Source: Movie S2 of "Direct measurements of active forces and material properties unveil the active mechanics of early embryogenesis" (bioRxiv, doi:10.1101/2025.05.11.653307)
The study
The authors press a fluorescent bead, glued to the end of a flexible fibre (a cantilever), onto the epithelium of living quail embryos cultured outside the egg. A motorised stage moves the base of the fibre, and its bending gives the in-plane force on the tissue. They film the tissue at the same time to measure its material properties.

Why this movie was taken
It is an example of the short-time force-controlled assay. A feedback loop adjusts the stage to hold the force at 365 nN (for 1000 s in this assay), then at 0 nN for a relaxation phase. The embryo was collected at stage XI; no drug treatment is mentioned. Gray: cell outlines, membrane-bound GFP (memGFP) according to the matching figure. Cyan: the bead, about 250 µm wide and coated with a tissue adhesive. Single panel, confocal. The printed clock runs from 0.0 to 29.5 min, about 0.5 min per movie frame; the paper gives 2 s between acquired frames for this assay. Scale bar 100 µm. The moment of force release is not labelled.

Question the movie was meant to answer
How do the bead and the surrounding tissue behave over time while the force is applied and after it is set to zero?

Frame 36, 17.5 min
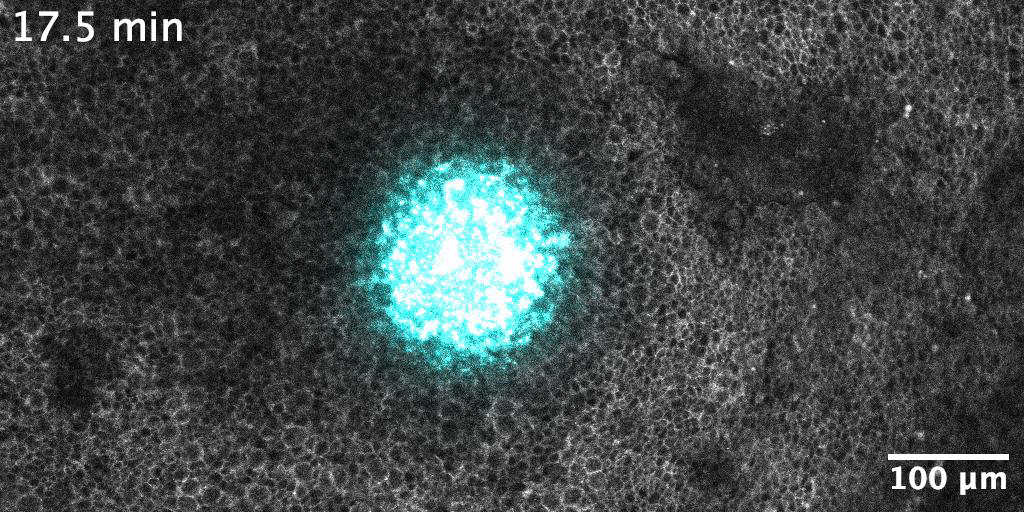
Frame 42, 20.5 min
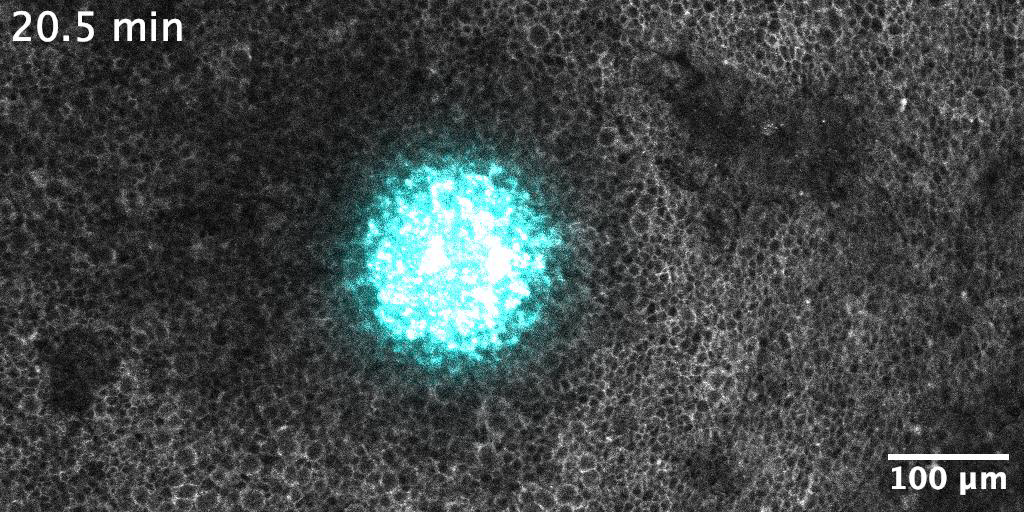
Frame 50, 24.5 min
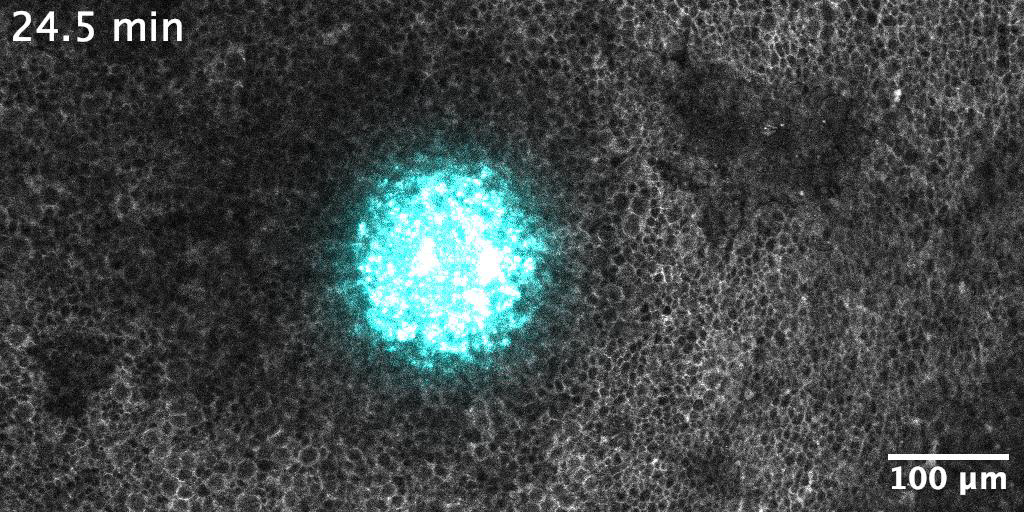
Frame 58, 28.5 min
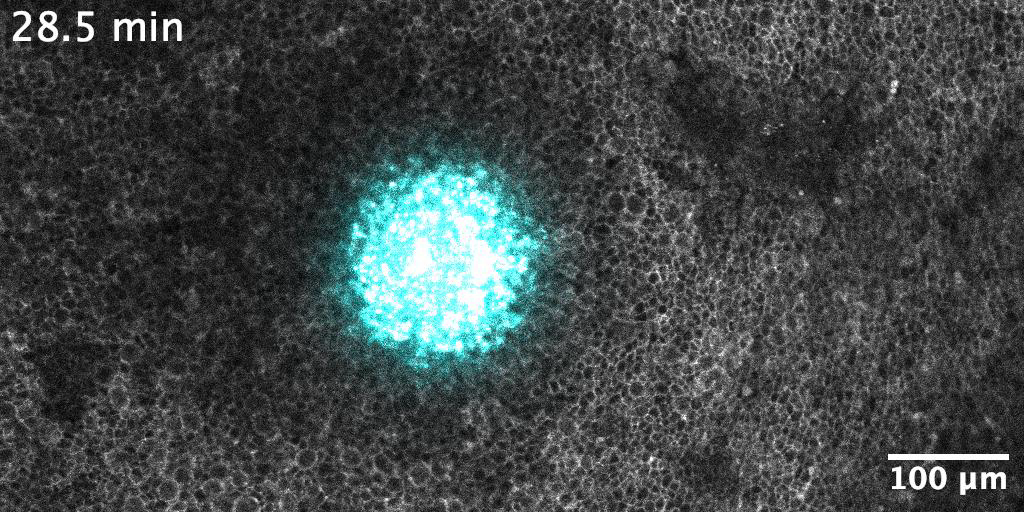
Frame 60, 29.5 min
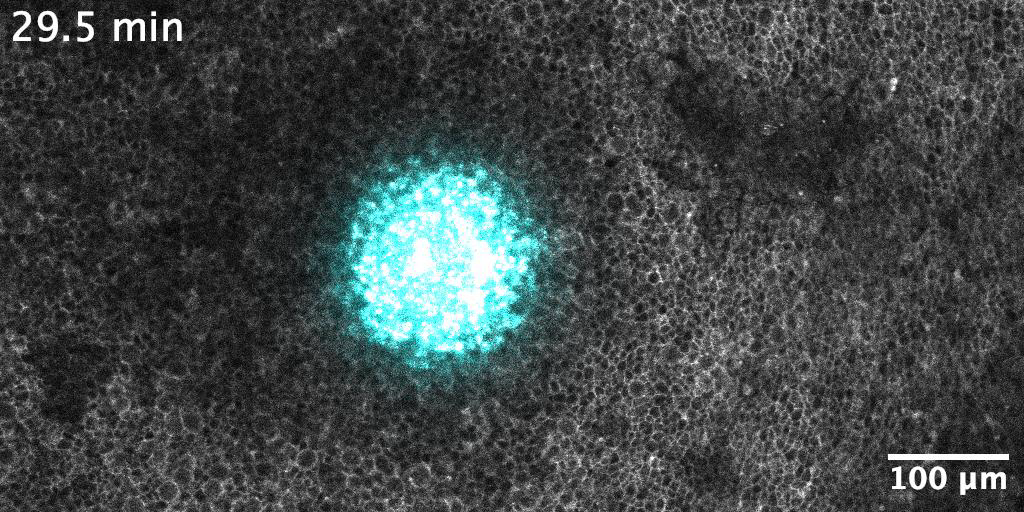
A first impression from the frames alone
Recoil has the time course expected from loading, but only a little over half the size. For a linear viscoelastic sheet, removing the load should replay the loading curve in reverse, minus the creep that would have continued. I took a smooth curve through the noted bead positions (23 µm at 0.5 min to 118 µm at 16.5 min) and assumed release at 1000 s. It predicts returns of roughly 26, 48, 60 and 69 µm at 17.5, 20.5, 24.5 and 29.5 min. The notes give about 16, 27, 35 and 39–40 µm, which is a nearly constant 0.55–0.6 of the prediction. Steady embryo drift cannot easily explain this: a shortfall of about 10 µm in the first minute would need drift far faster than any seen here. Candidate causes are stiffening of the sheet under load, plastic loss already within the fast response, a larger or firmer bead contact, or an opposing preload before time zero that made the loading step bigger than the release step. This goes beyond 'a third was recovered', because incomplete recovery alone is expected even for linear viscoelastic flow.

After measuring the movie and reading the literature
Pulled embryo sheet springs back less than expected
In one quail embryo, a bead released from a steady sideways pull sprang back only about 0.6 as far as its forward movement predicts for a linear sheet starting from rest, but an unrecorded earlier push would explain this as well as a lasting change in the tissue.

What could not be tested comes first. The movie holds one pull and one release in one embryo, with nothing before time zero. None of the three other movies contains a step release. The cause of the effect is therefore open.

The effect itself is measured. The bead moved 116 µm by 16.5 min and ended at 76 µm. A linear viscoelastic sheet starting from rest should have returned 27.7, 45.6, 58.7 and 65.7 µm at 17.5, 20.5, 24.5 and 29.5 min. It returned 15.7, 27.4, 34.8 and 39.4 µm: ratio 0.57-0.60, or 0.52-0.70 across fit windows. An unrestricted linear kernel fits the trace with 2.84 µm error, 2.56 with steady drift and 1.19 if recoil is scaled by 0.62; three synthetic linear traces gave 0.97-1.03. The earliest ratio depends on the release moment.

The tissue also falls short: 20 of 20 tracked points have a recoil factor below 0.9, so bead slip alone is not the cause. Relative to nearby tissue the bead's factor is about 0.8, but relative to far tissue 0.66, and a point-force proxy gives 0.51-0.69. The factor rises with distance rather than falling. I therefore withdraw the claim that the loss is mainly embryo-scale.

The decisive rival was tested. A prior opposite load, relaxing after time zero, fits as well as reduced recoil (1.18-1.27 against 1.19 µm). It must be large, 70-130% of the test force, and its best size differs between bead and tissue; but the recoil factor differs too. The paper describes an oscillation test before each experiment and allows prestress in 2 of 7 sweep embryos, though not for this one.

The source paper plots the short recoil in Fig. 3e and equal force steps in 3f. Its flow-corrected 3h recovers about 53%; points sit above the linear fit for several minutes, and the fit meets the end. By-eye ratios are 0.70-0.81, but a straight-line extrapolation approached 1 late on. The authors warn that tip motion alone cannot give material properties.

The nearest paper opened describes visco-plastic recoil in single fibroblasts; Xenopus gastrula tissue was judged adequately linear. What is left is one epiblast trace of the same form. Repeated and reversed steps with the record before zero would decide.

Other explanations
Prior load (0.35): fits as well as reduced recoil. Methods describe manual lowering and a short oscillatory test; Appendix B allows prestress in 2 of 7 control sweep embryos, about 100 s before start. It is not reported for this embryo. Bead y moves only 1-2 µm early, so the strain would have to lie along the pull.

Irreversibility or stiffening (0.3): predicts scaled recoil of unchanged shape, as seen; k is not uniform.

Unsteady embryo flow (0.15): tissue circulates throughout. Steady drift alone leaves 2-3 µm misfits; unsteady flow was not modelled.

Changed contact (0.1): the bead disc grows about 5.5% under load and shrinks back over about 8 min; focus, tilt or indentation not separated.

Controller overshoot, incomplete release (0.05): Fig. 3f shows about 50 µm deflection from the first plotted sample and about 0 after release; raw 2 s data unavailable, nothing before zero plotted.

Bead slip alone (0.05): 20 of 20 tissue points recoil short too. Transverse tissue motion is also larger at loading than release: 5.3 and 4.8 µm in the first 30 s against 1.3 and 2.6 µm, at two points inspected.

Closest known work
Nearest opened: PMC8061695, a review giving the visco-plastic power law of Bonakdar et al. 2016 (not opened) for a fibroblast pulled by a magnetic bead: loading has elastic plus plastic compliance, recoil only the elastic part. Same: recoil of reduced size and unchanged time course. Differs: single cell, six deformation cycles, known history. Left as new here: the same form in one avian epiblast trace, with cause unproven.
PMC3011006 (opened): Xenopus gastrula suction and release; a linear power law judged adequate, although suction and release parameters were uncorrelated and slippage occurred. Differs: concludes for linearity.
PMC6509404 (opened): Drosophila bead pulling; incomplete relaxation ascribed to a linear viscous element; pre-force drift subtracted.
PMC10584372 (opened): Drosophila recoil 85-100% complete.
PMC10259510 (opened): avian force microscopy; no creep-recovery test in the passages returned.
PMC7487363: quail ECM rheology, search listing only.

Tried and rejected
Centroid tracking, three creep windows, shifted release time, unrestricted linear kernel, steady drift: none restores k = 1 for the bead trace.

Against a material reading: prior opposite load fits equally well. Against my earlier split into embryo-scale and small local parts: k rises with distance; near-tissue and far-tissue ratios are similar (0.44 and 0.51 at 17.5 min, 0.52 and 0.53 at 29.5 min); relative to far tissue k is 0.66, not 0.8; Stokeslet fits give 0.51-0.69 and 30-38% recovery, well below the 53% of Fig. 3h, so my local measure does not reproduce the authors'. The split is dropped. For bead minus near tissue, linear plus drift (0.67 µm) is hardly worse than free k (0.54), and noise is 0.31. Not run: unsteady-flow model, authors' finite-element pipeline.

